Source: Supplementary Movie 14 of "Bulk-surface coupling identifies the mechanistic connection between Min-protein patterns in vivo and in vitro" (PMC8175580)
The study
The authors put purified E. coli MinD and MinE with ATP into wide, flat microchambers whose inner walls carry a supported lipid bilayer, and ask how chamber height (2 to 57 µm) and the MinE:MinD ratio (0.5 to 3, with MinD at 1 µM) affect the proteins on the membrane. There are no cells.

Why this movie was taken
It belongs to a set (Movies 11 to 14) of example recordings from the height and ratio survey, apparently grouped by pattern type. MinD (Cy3) is green and MinE (Cy5) is red, so overlap looks yellow to orange. The frame seems to be a grid of square fields, one per condition; which axis is height and which is ratio is not labelled, and black positions have no recording. Tiles that turn black later have probably just reached the end of their clip. Imaging began about 30 min after injection, with images every 30 to 60 s; no clock or scale bar is visible.

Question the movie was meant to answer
What do the membrane-bound Min proteins look like in each condition shown, and how do they change over time?

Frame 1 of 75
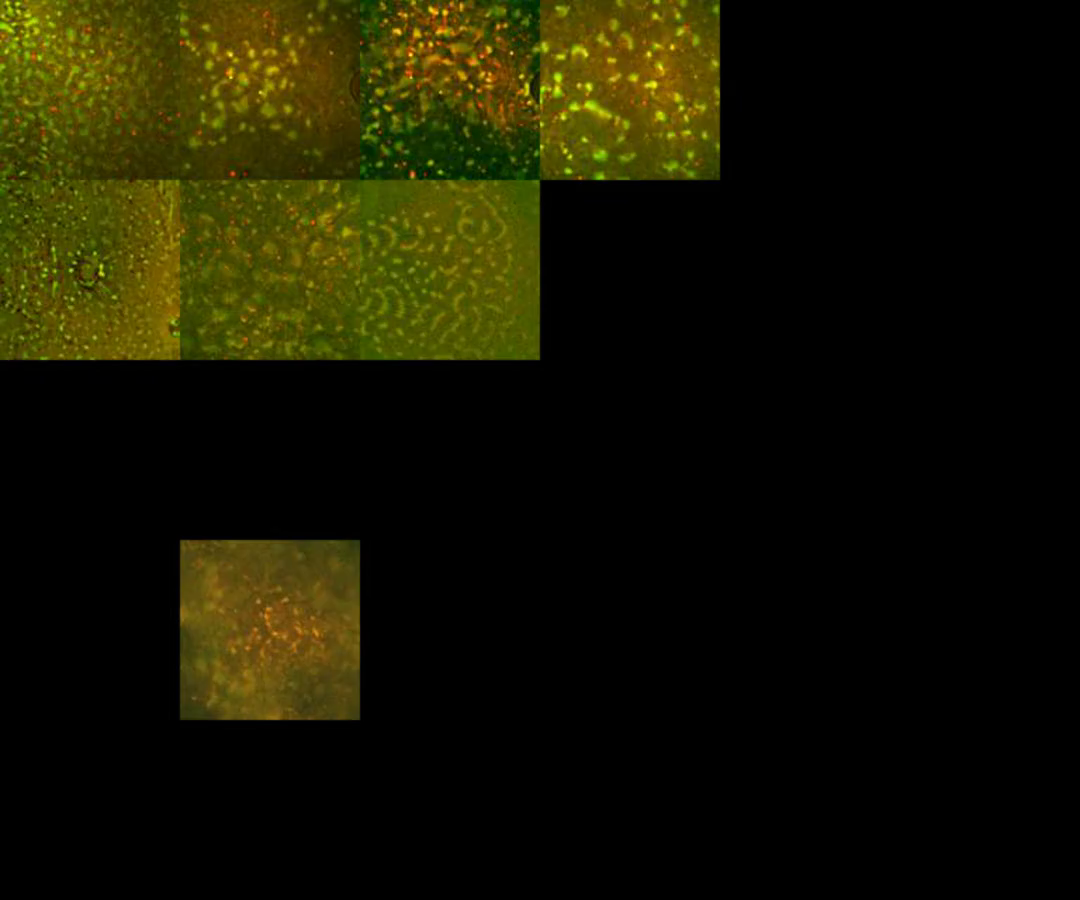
The system is a bare reaction-diffusion oscillator: purified MinD, MinE and ATP between lipid bilayers, with no cell. From other work, MinD-ATP dimers bind the membrane and help more MinD to bind. They recruit MinE, which triggers ATP hydrolysis and sends MinD-ADP back into the bulk, where it must exchange nucleotide before rebinding. Chamber height sets how much bulk supplies each membrane and how strongly floor and ceiling communicate through it, while the MinE:MinD ratio shifts the balance between attachment and release. The survey asks which patterns these two settings allow.

About half an hour after injection, the proteins are already unevenly distributed in all eight recorded conditions, but mostly as disconnected patches rather than long wave trains. MinD and MinE largely overlap in these patches, as expected if MinE binds where MinD has accumulated. Domain shape differs: small dots in some fields, broader blobs in others, and in one, short curved arcs that resemble broken wavefronts. Some compact, MinE-rich puncta lack matching MinD and may be aggregates. Blurred patches could lie on the opposite, out-of-focus membrane. One frame cannot show whether domains travel, blink in place or stay fixed; the next frames should.

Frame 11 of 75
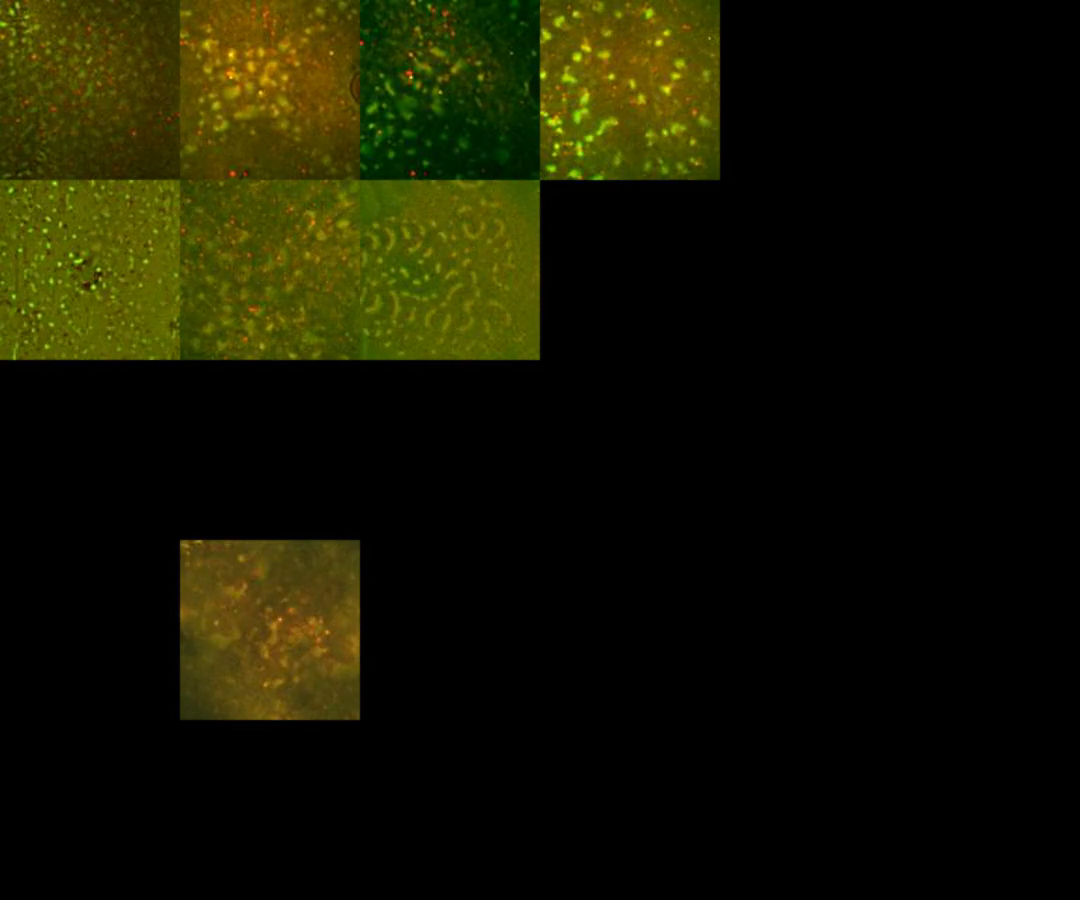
The Min domains prove to be dynamic, and the conditions run at very different speeds. In the arc-forming field, the proteins rearrange at every image: domains tend to appear where the gaps were one image earlier, so one round of attachment and MinE-driven release takes about two images. Rows of crescents near the left edge recur in the same places as repeated wave trains, while dots flicker beside them without a shared direction. Sampling this close to the wave period leaves the direction of travel uncertain. The large MinD-rich blobs in the top row's last field change more slowly, over two or three images, and the second field's rounded patches more slowly still. In the second row's first field, small dots last a few images before others replace them; the dark spots there probably come from background correction.

The third field of the top row dims most: its MinE signal falls steeply in patches and in bare areas alike, faster than MinD, which leaves mostly MinD visible. Loss from the whole field fits Cy5 bleaching better than release into the bulk, which would keep the dye in view. The first field dims in both proteins, probably for the same reason. Its fixed puncta match those of the second field exactly, so the second and third fields probably view the same spot of a chamber.

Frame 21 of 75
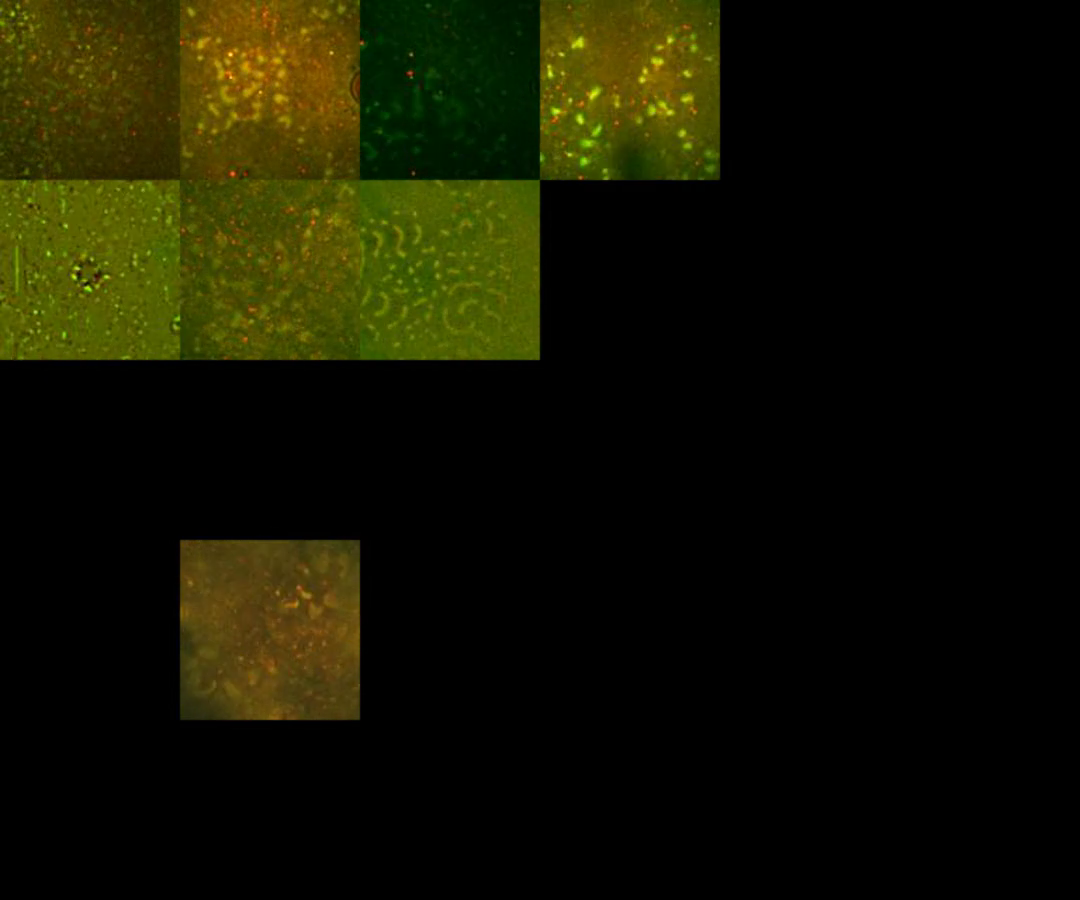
In the arc-forming field, the Min proteins now organise over longer distances. One wavefront in its lower right curls into a hook and then an incomplete spiral, while the crescents on the left go on repeating as trains. This fits self-sustaining waves: MinD binds at the front, MinE releases it behind, and the membrane needs a recovery period before the next front. In other reaction-diffusion systems, the free end of a broken front curls this way. The fronts still turn over about every two images, so each image catches a different moment of the cycle. Dots persist in the MinD-richer centre, so local composition may help decide between dots and arcs.

In the top row's second field, rounded patches give way to elongated, curved segments, so this cluster is being remodelled in place. The third field keeps losing MinE and now MinD signal, from patches, bare areas and fixed puncta together. Faint MinD patches still change shape slowly beneath this, so bleaching hides the pattern more than the system loses it. The last field's MinD-rich blobs, and the patches in the isolated lower field, keep rearranging without forming wave trains.

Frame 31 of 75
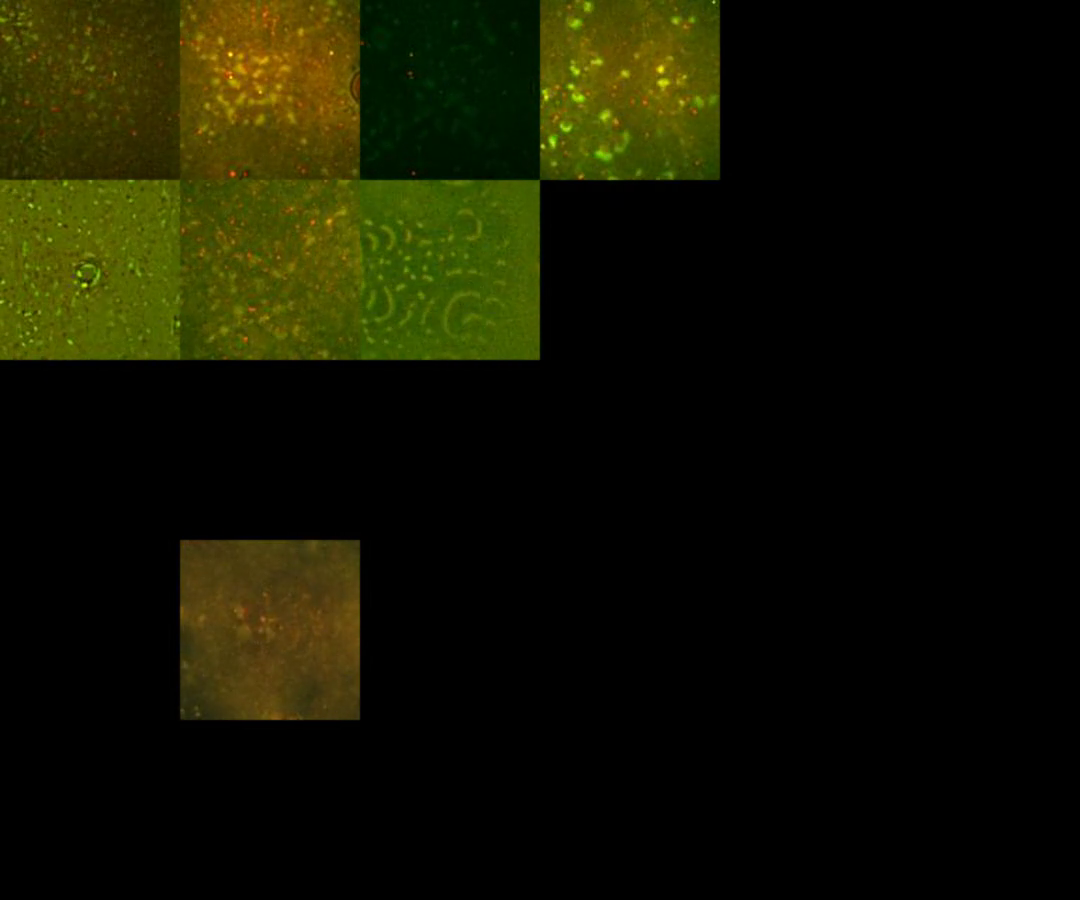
In the arc-forming field, the Min waves keep their spiral organisation. The lower-right front breaks and re-forms a curl in nearly the same region at each cycle of roughly two images. A rotating free end would re-excite its surroundings each time the membrane recovers, so it could probably act as a local pacemaker. Near the upper right, a smaller front closes into a hook or ring and opens again, as it has done since the first images. The dots persist beside them, so the forms coexist in one chamber.

In the top row's last field, several MinD-rich blobs open into crescents and horseshoes. This would fit patches growing outward while MinE clears their interiors. The second field's elongated segments are mostly rounded patches again, so the earlier change was a fluctuation rather than a lasting conversion.

The isolated lower field loses its larger curved patches, keeping only a small central cluster; detachment or focus drift could explain this. In the third field even the fixed puncta have dimmed, and the MinE signal is almost gone from bare areas as well, so bleaching is the best explanation. MinD patches that remain are faint but still reshape slowly, so the reactions themselves continue.

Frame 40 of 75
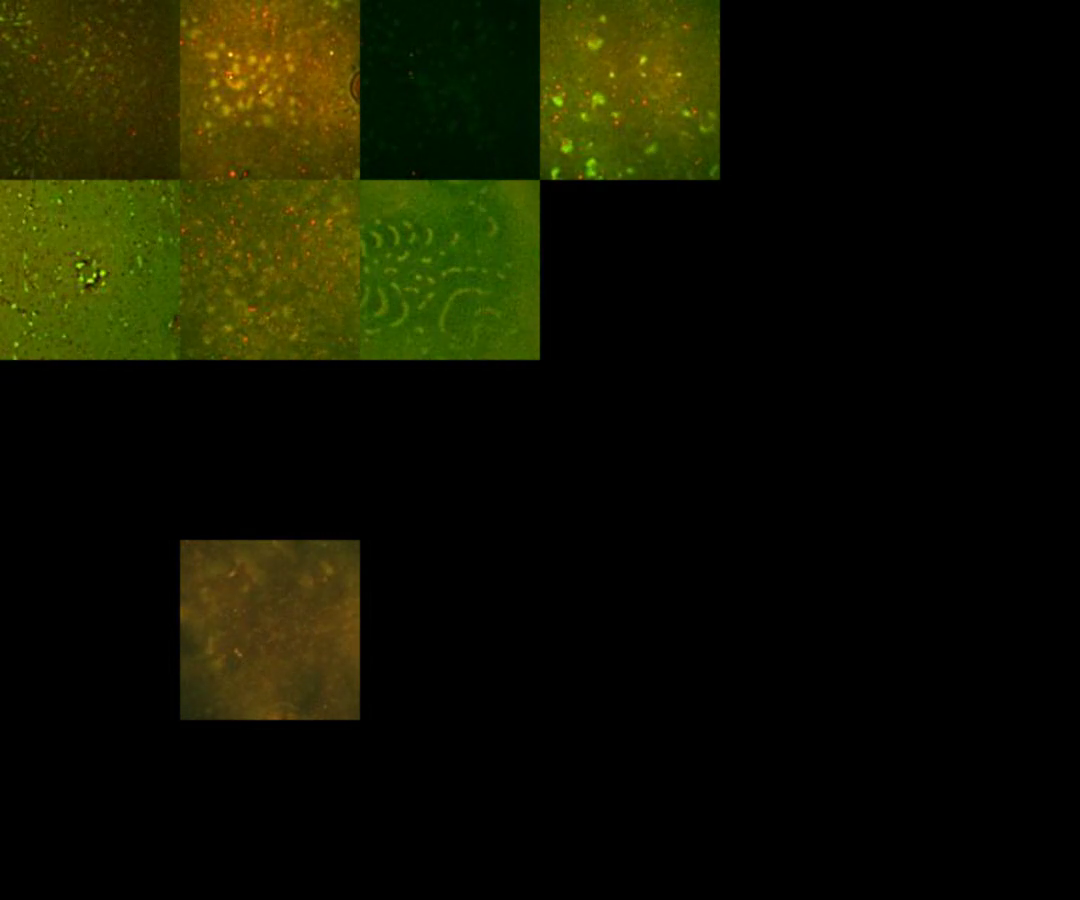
In the arc-forming field, the Min waves continue as repeated trains. The lower-right spiral keeps one long front with a second, shorter one curling inside it, and over these nine images the inner front disappears and returns about four times. This supports the pacemaker idea: membrane behind one front recovers enough to bind MinD again. At 30 to 60 s per image the cycle lasts roughly one to two minutes, unless the sampling hides a faster one; in other shallow chambers the Min zone re-forms in 1 to 5 min (PMC5217063). Toward the upper left, the row of crescents near the edge stands where it has stood since the early images, all curved the same way. Their convex sides face away from the left edge, so they probably spread from there. Dots and dashes persist between the trains. The upper hook is caught as a short arc, one phase of its own repeating cycle.

In the top row's last field, horseshoes have given way to fewer, mostly compact MinD patches, so the opened shapes were transient. The isolated lower field loses its central cluster but gains faint patches elsewhere; its earlier loss was therefore at least partly redistribution, not simply permanent detachment.

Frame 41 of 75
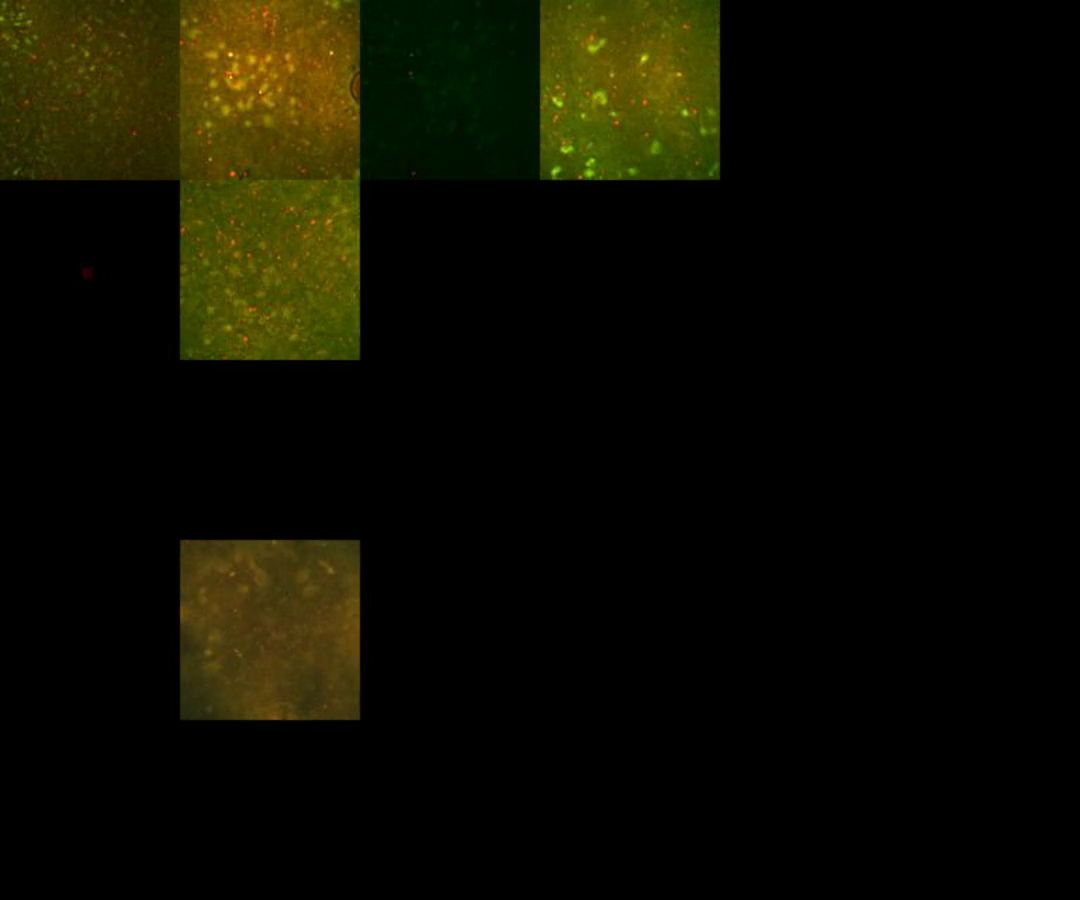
The Min patches persist from one image to the next while changing shape, except in the arc-forming field, which had turned over about every two images. In the top row's last field, individual MinD-rich patches can be followed: one extends an arm, another lengthens and a lower one becomes rounder, while a small spot fades. MinD attachment and MinE-driven release probably shift their edges gradually, with bulk exchange refilling them, rather than clearing and rebuilding each patch between images. The second field's rounded cluster barely changes, so its earlier remodelling must take several frames.

In the isolated lower field, faint patches near the upper edge become clearer, which supports renewed membrane accumulation, though focus could contribute. The second row's middle field barely changes either: its small patches and fixed puncta keep their places, and the balance of MinD and MinE stays within its usual variation.

The arc-forming field and the second row's first field lose bulk and membrane signal together, which almost certainly marks the end of their recordings rather than collapse of the waves.

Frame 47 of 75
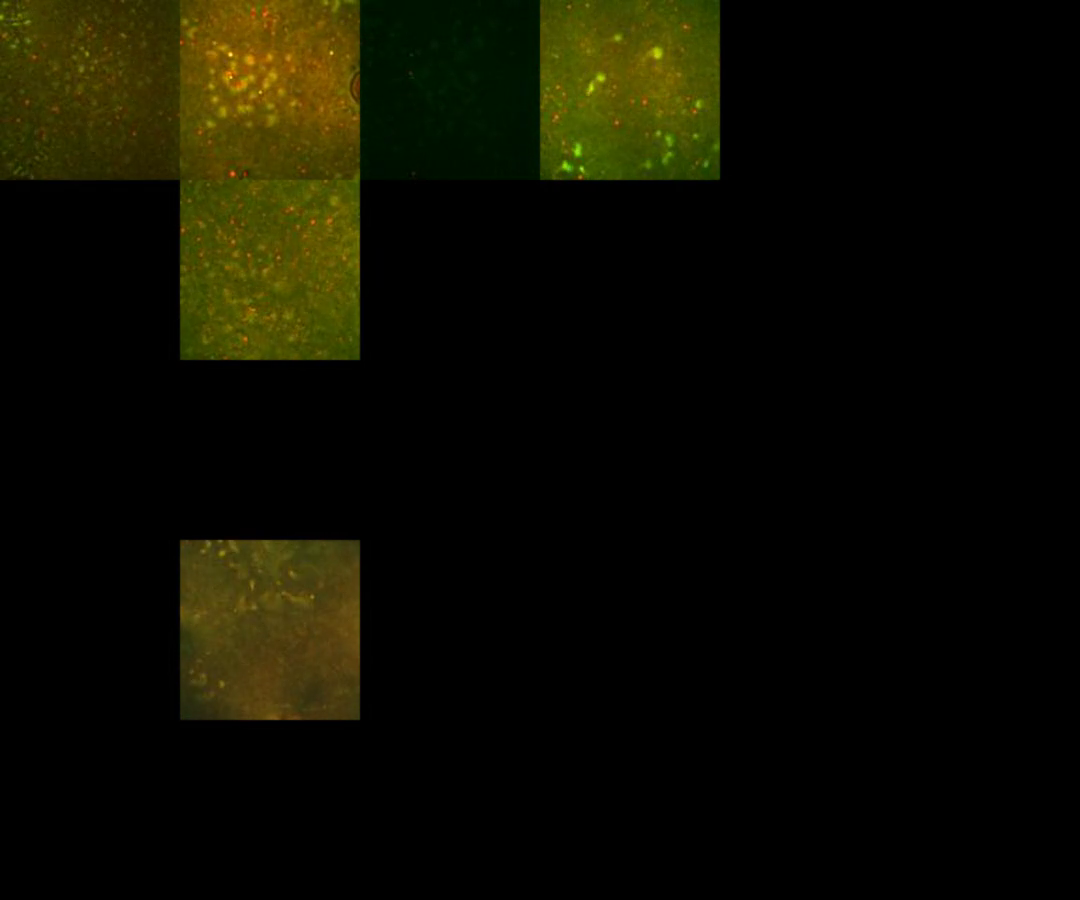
The MinD-rich patches in the top row's last field now behave as individual domains that shift and divide over several images. The central horseshoe closes into a compact patch, drifts a short way toward the upper edge, then stretches and pinches into two lobes; a lower-right patch also elongates and breaks into pieces. MinD probably binds on one side of each patch while MinE releases it on another, so the domain shifts without the bound proteins having to travel with it. Nearby MinE-rich puncta stay in place, which rules out stage drift.

In the isolated lower field, broad, faint patches give way to smaller, sharper spots, first as a broken chain across the upper part, then also near the lower left. Renewed binding at separate sites fits this stepwise appearance, although a focus change could explain some of the sharpening.

The second field's rounded cluster again changes only locally, while the second row's middle field keeps reshuffling small patches without making waves.

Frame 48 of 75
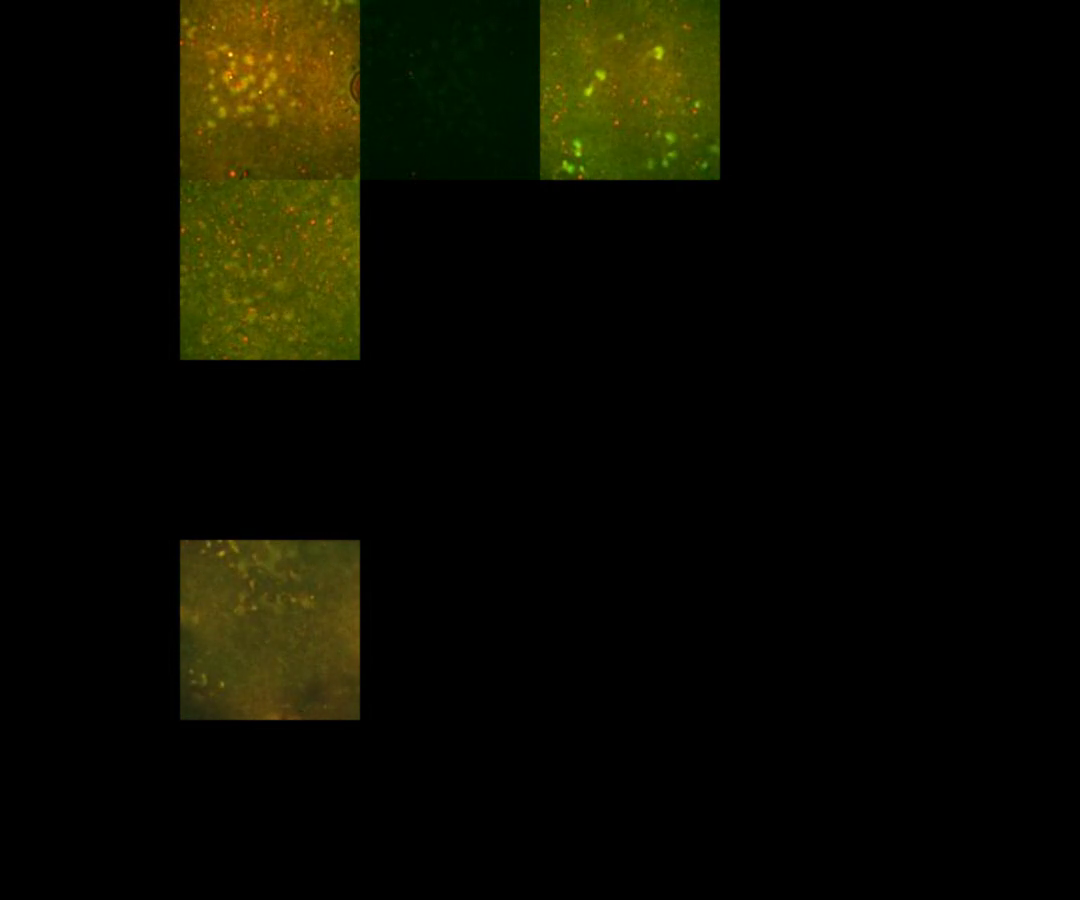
The dividing MinD patch in the top row's last field now completes its split: the two lobes, still joined by a bridge one image ago, have become separate rounded domains slightly farther apart. MinE-driven release has probably cleared the narrow bridge while fresh MinD binding sustains each half, so division takes only an image or two once a neck forms. The compact patch toward the upper right gains a small hook, and the lower-right group also changes outline, while the MinE-rich puncta between them stay put.

In the isolated lower field, spots in the broken chain change shape and spacing but keep to the same zones, so binding continues there. Around them the diffuse MinD signal rises across most of the field while MinE holds nearly steady, a change that began at the upper edge an image or two earlier. A broad MinD-rich band in the bulk or on the out-of-focus membrane could do this, though uneven illumination could too. The second field's rounded cluster barely changes.

The first field loses bulk and membrane signal together, almost certainly because its recording ended. It still held fine, short domains near its left-hand corners one image earlier, so the fading noted before had not abolished its pattern.

